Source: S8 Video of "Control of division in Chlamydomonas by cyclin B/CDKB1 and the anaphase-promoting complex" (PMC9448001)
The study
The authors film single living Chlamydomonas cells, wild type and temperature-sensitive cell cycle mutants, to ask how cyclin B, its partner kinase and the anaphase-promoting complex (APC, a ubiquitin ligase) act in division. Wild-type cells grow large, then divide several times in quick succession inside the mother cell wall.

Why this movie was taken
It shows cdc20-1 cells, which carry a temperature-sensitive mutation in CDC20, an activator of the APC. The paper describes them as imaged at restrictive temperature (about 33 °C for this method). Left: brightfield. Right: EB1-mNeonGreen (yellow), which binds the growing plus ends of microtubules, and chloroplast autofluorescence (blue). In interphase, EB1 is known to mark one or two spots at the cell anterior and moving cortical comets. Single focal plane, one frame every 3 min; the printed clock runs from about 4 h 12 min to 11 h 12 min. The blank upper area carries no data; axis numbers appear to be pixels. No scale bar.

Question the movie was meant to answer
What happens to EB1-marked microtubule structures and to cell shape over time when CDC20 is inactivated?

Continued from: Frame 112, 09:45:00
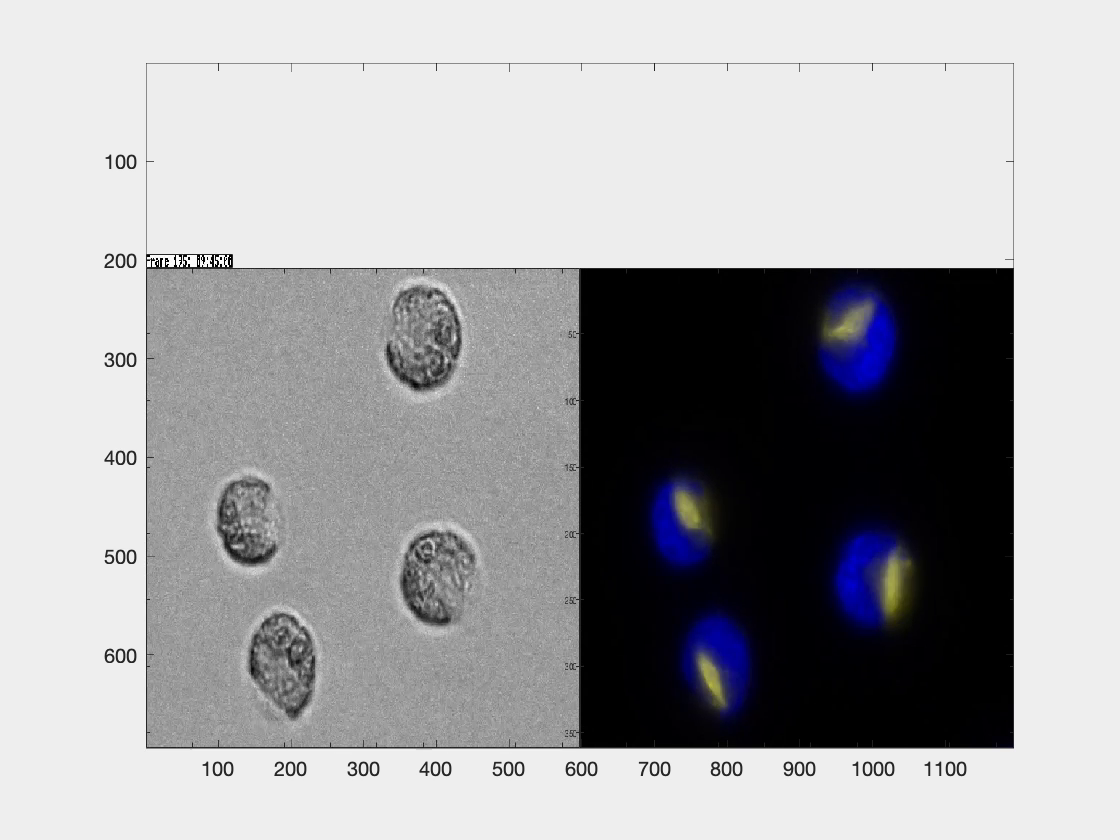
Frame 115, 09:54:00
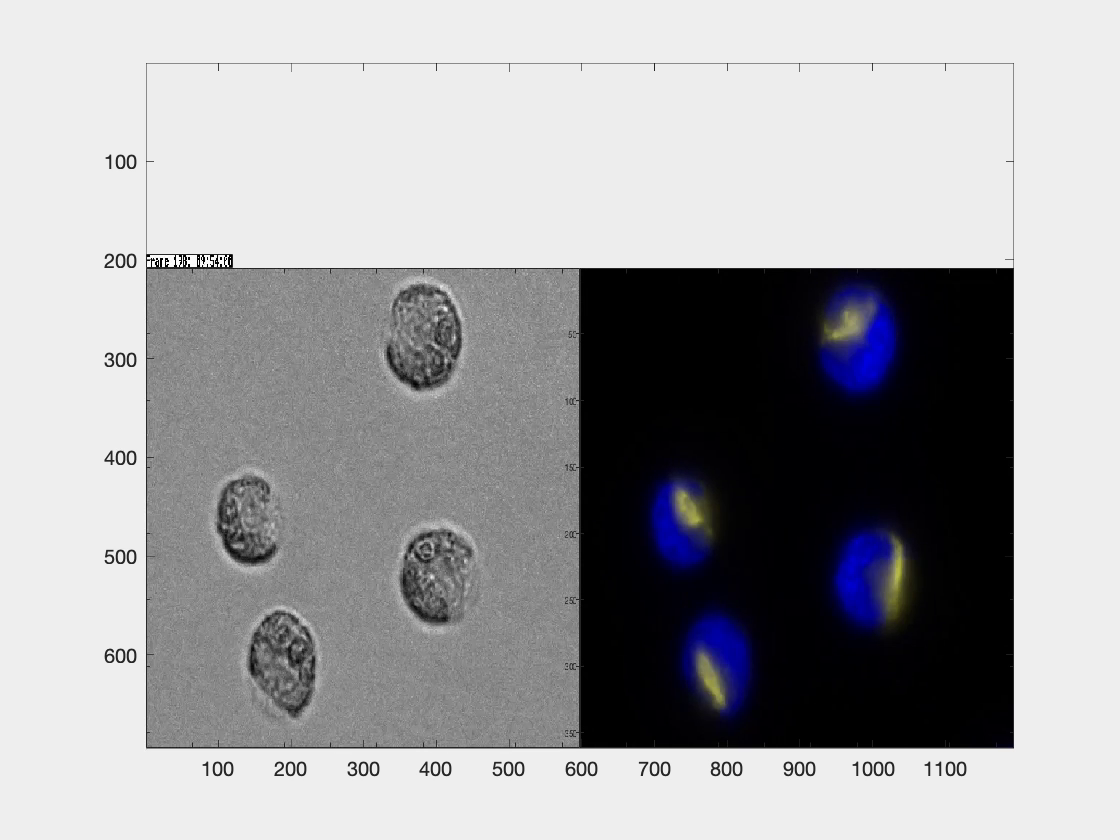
The right cell's arrested array changes shape again, about 153 minutes after its EB1 mass appeared. EB1 narrows from a broad bar to a thin line by 09:48, and by 09:54 it forms a slightly bowed band along the anterior side, with fainter haze between it and the chloroplast. Growing plus ends are probably being concentrated into a tighter bundle, or the spindle is shifting toward the cell surface; a sheet-like array turning edge-on in this plane would look similar. The band is far longer than the interphase anterior focus and has not split, so I read neither mitotic exit nor anaphase. It also shows that the even bar at 09:45 was only a passing shape.

EB1 becomes patchier in the top and left cells, while the elongated cell's spindle barely changes. The paired pyrenoid-like rings persist in the top and elongated cells without further cleavage, consistent with microtubule turnover continuing under a sustained APC-CDC20 block.

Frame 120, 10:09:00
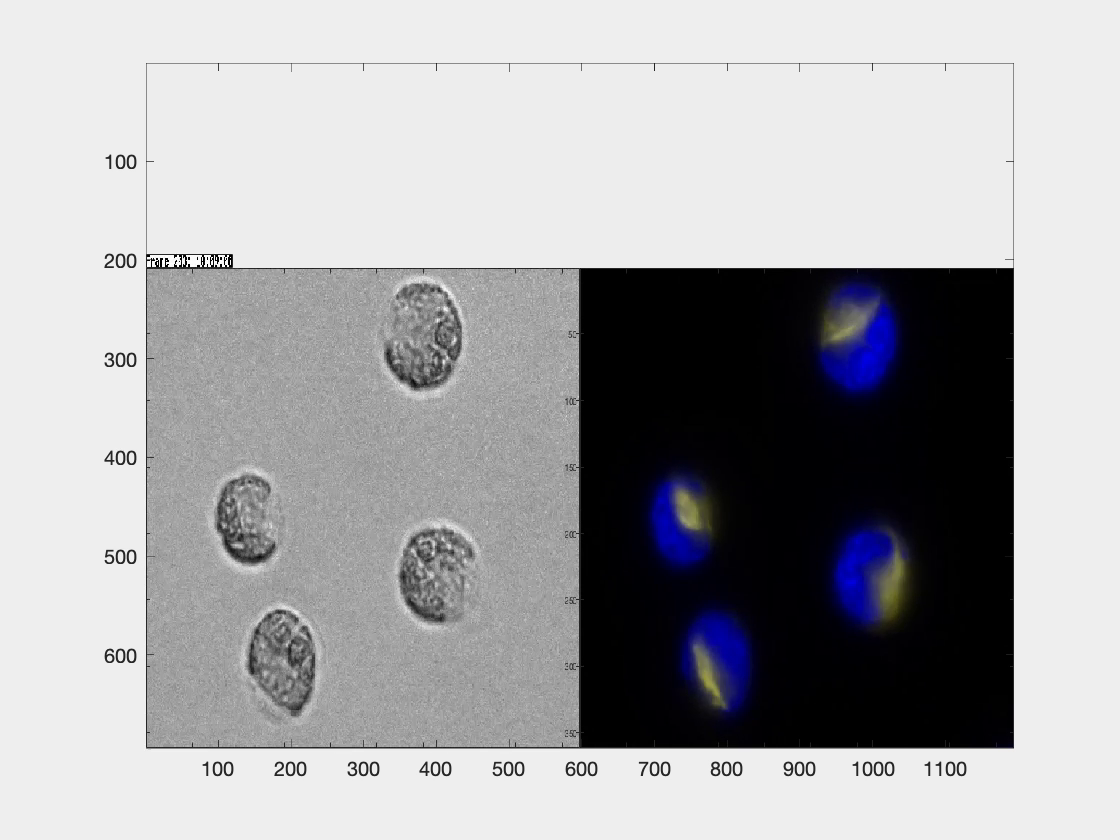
The four arrested cells keep rearranging their microtubules without leaving mitosis. In the right cell, about 168 minutes after its EB1 mass appeared, the tight anterior band of 09:54 widens step by step toward the chloroplast, becoming a dimmer wedge by 10:09. The bundle was therefore another passing shape: plus ends probably spread out again as microtubules turned over, or a sheet-like array rotated in this plane. The top cell's patchy EB1 becomes a diffuse fan with a line along the chloroplast boundary, while the elongated cell's spindle is thinner and reaches its tapered end. None separates into two masses or regains an anterior interphase focus, as expected if APC-CDC20 stays inactive.

The left cell's chloroplast-rich body becomes more concave toward its EB1 array, but a faint outer edge remains beyond the hollow. This is probably chloroplast-free cytoplasm holding the spindle, which favours chloroplast displacement over surface retraction or a furrow. No cell completes cleavage.

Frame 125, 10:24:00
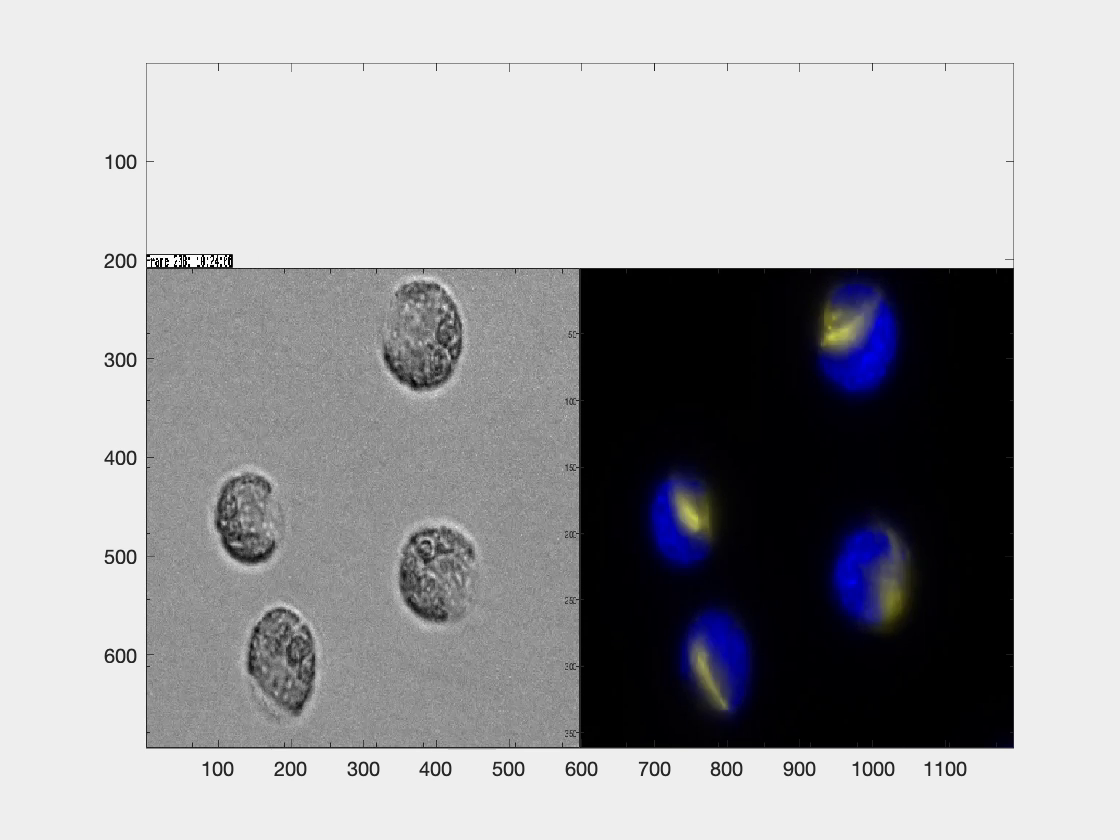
The four cells remain arrested in mitosis, and their microtubule arrays are becoming uneven rather than dividing. In the top cell, the EB1 fan first dims and spreads, then from about 10:18 gathers into a bright band along the chloroplast boundary, strongest toward the cell edge. The right cell's EB1 wedge fades over most of its length and stays brighter near one end, about 183 minutes after its mass first appeared. The left cell's EB1 narrows, then gathers into a compact patch within its array. Growing plus ends are probably being redistributed as microtubules turn over, although tilting through the single plane could contribute. EB1 brightens in all four cells together between 10:18 and 10:24, so part of the gain in brightness is probably imaging rather than new plus ends. The right cell recovered from a similar lopsidedness after 09:39, so this is not yet evidence of collapse.

The elongated cell's tapered spindle lengthens only slightly. No array separates into two or returns to an interphase anterior focus, and no cell completes cleavage, which still fits inactive APC-CDC20. The left cell's faint outer edge persists beyond its hollowed chloroplast, again favouring chloroplast displacement over furrowing.

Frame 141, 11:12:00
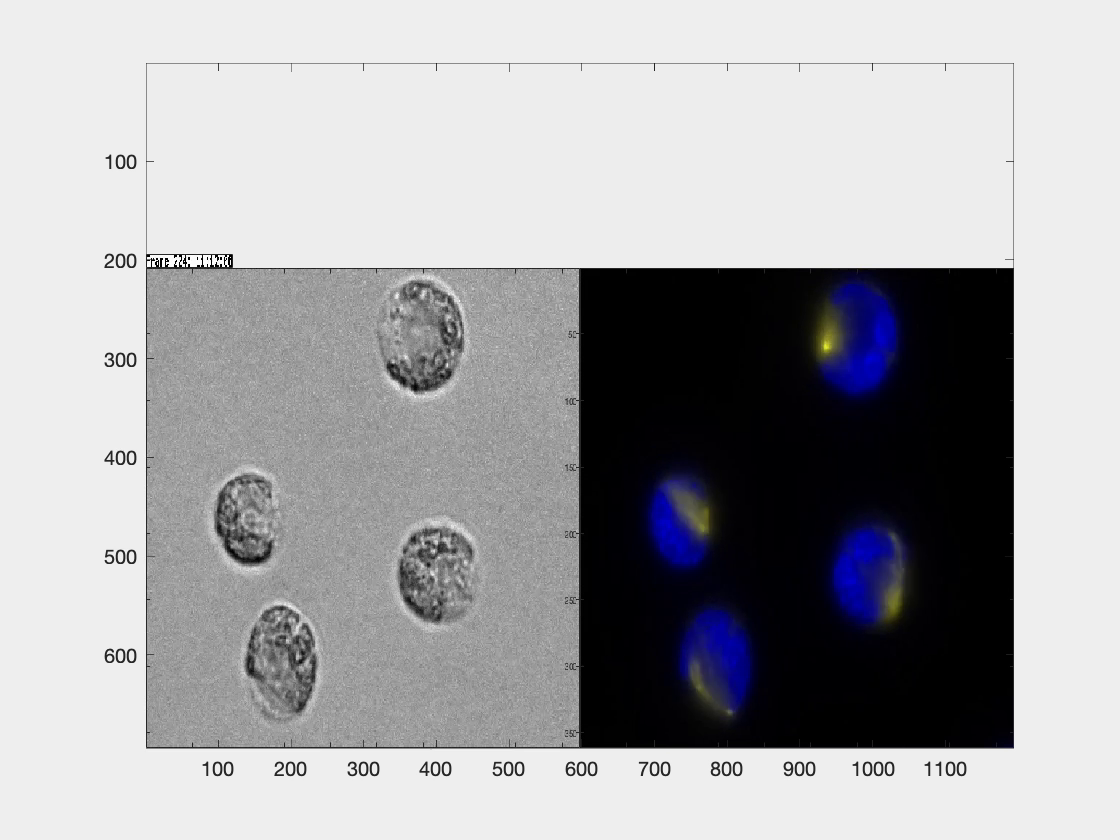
The top cell is the first to lose its long-lived mitotic array, about three hours after the array appeared. EB1's band curls and shrinks toward the anterior edge by 10:39, and by 10:42 it is a single bright focus there, which persists to 11:12. A broad pale space opens in the cell's middle in the same few minutes, perhaps a large nucleus or cleared cytoplasm, while the other cells look unchanged in brightfield, so a shared focus shift is unlikely. The focus resembles the interphase one, so the cell may have slipped out of mitosis without dividing, perhaps through slow cyclin B loss. Collapse of the spindle onto one pole, or rotation of the cell's contents, remains possible.

The other three cells keep elongated EB1 arrays, now about 195–231 minutes old. The elongated cell's fades to a haze along its flank, the right cell's is brightest at one end, and the left cell's tilts and lengthens by about a third into a dim wedge. EB1 dims in all four cells together at 10:42–10:45 and partly recovers at 10:48, so some of the weakening is probably imaging; fewer growing plus ends or bleaching could explain the rest.

No cell visibly separates its spindle or completes cleavage by the end. These cells therefore enter mitosis but stall there. The study's movie of cdc27-6, affecting another APC component, also keeps an undivided EB1 array for well over an hour, which supports an APC block.

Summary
Chlamydomonas organises its interphase microtubules from anterior basal bodies, then builds a spindle for mitosis. In other eukaryotes, APC-CDC20 ends metaphase by targeting securin and cyclin B. From 04:12 to about 07:00 all four cells grow with EB1 at the anterior edge, brightening slowly from about 05:15, so CDC20 loss has no visible effect in interphase. The right cell forms a broad EB1 mass, probably a spindle, at 07:21. The elongated cell follows at 07:39 after showing two foci, the top cell at about 07:45 and the left by 07:57. In the study's wild-type movies the same sequence gives a spindle lasting only a few minutes, and a round takes about 40; these arrays last for hours without separating. From 07:45 posterior notches appear, and paired pyrenoid-like rings in the top cell by 08:15, while the arrays lengthen and reorient. By 10:42 the top cell's array has shrunk to one anterior focus, perhaps through mitotic slippage. The other three keep elongated arrays to 11:12. No cell visibly completes cleavage.

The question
The movie answers this partly. EB1's interphase focus (06:15) gives way to a spindle-like mass (07:39), which persists as a lengthening, changing array (09:39) for about three hours in the top cell and 195–231 minutes, to the end, in the others (11:12). Cell outlines become notched or tapered and the chloroplast hollows beside the array, but no division is completed. This supports CDC20 being dispensable for mitotic entry but needed for timely progress beyond it, and the similar lasting array in the study's cdc27-6 movie points to the APC. This movie alone cannot prove metaphase arrest: it lacks chromosome and cyclin B markers and a permissive-temperature control, and shows four cells in one focal plane.

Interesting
1. Two pyrenoid-like rings flank a posterior notch in the top cell by 08:15, and a second ring is visible in the elongated cell by about 09:03. The wild-type cell shows a similar pairing as its first furrow forms, so pyrenoid and chloroplast division may begin without anaphase. Confidence is moderate, since focus could reveal an existing second ring. Z-stacks with a tagged Rubisco would test this.

2. The blocked arrays lengthen and keep reshaping without splitting (08:15–10:24): the right and elongated cells' nearly double, while the left cell's gains about a fifth. Microtubule growth or sliding may continue while chromatids stay joined, or a sheet-like array may be rotating. I am confident of the shape changes but not the cause. Volumetric imaging of tubulin, spindle poles and chromosomes would separate these.

3. The top cell's array shrinks to one anterior focus between 10:39 and 10:42, as a pale space opens in the cell's middle, and stays so to 11:12. This could be slippage out of mitosis or collapse onto one pole. Confidence in slippage is low, with one cell and no mitotic-state marker. Longer filming with tagged cyclin B and a nuclear marker would show whether cyclin B falls and an interphase nucleus returns.

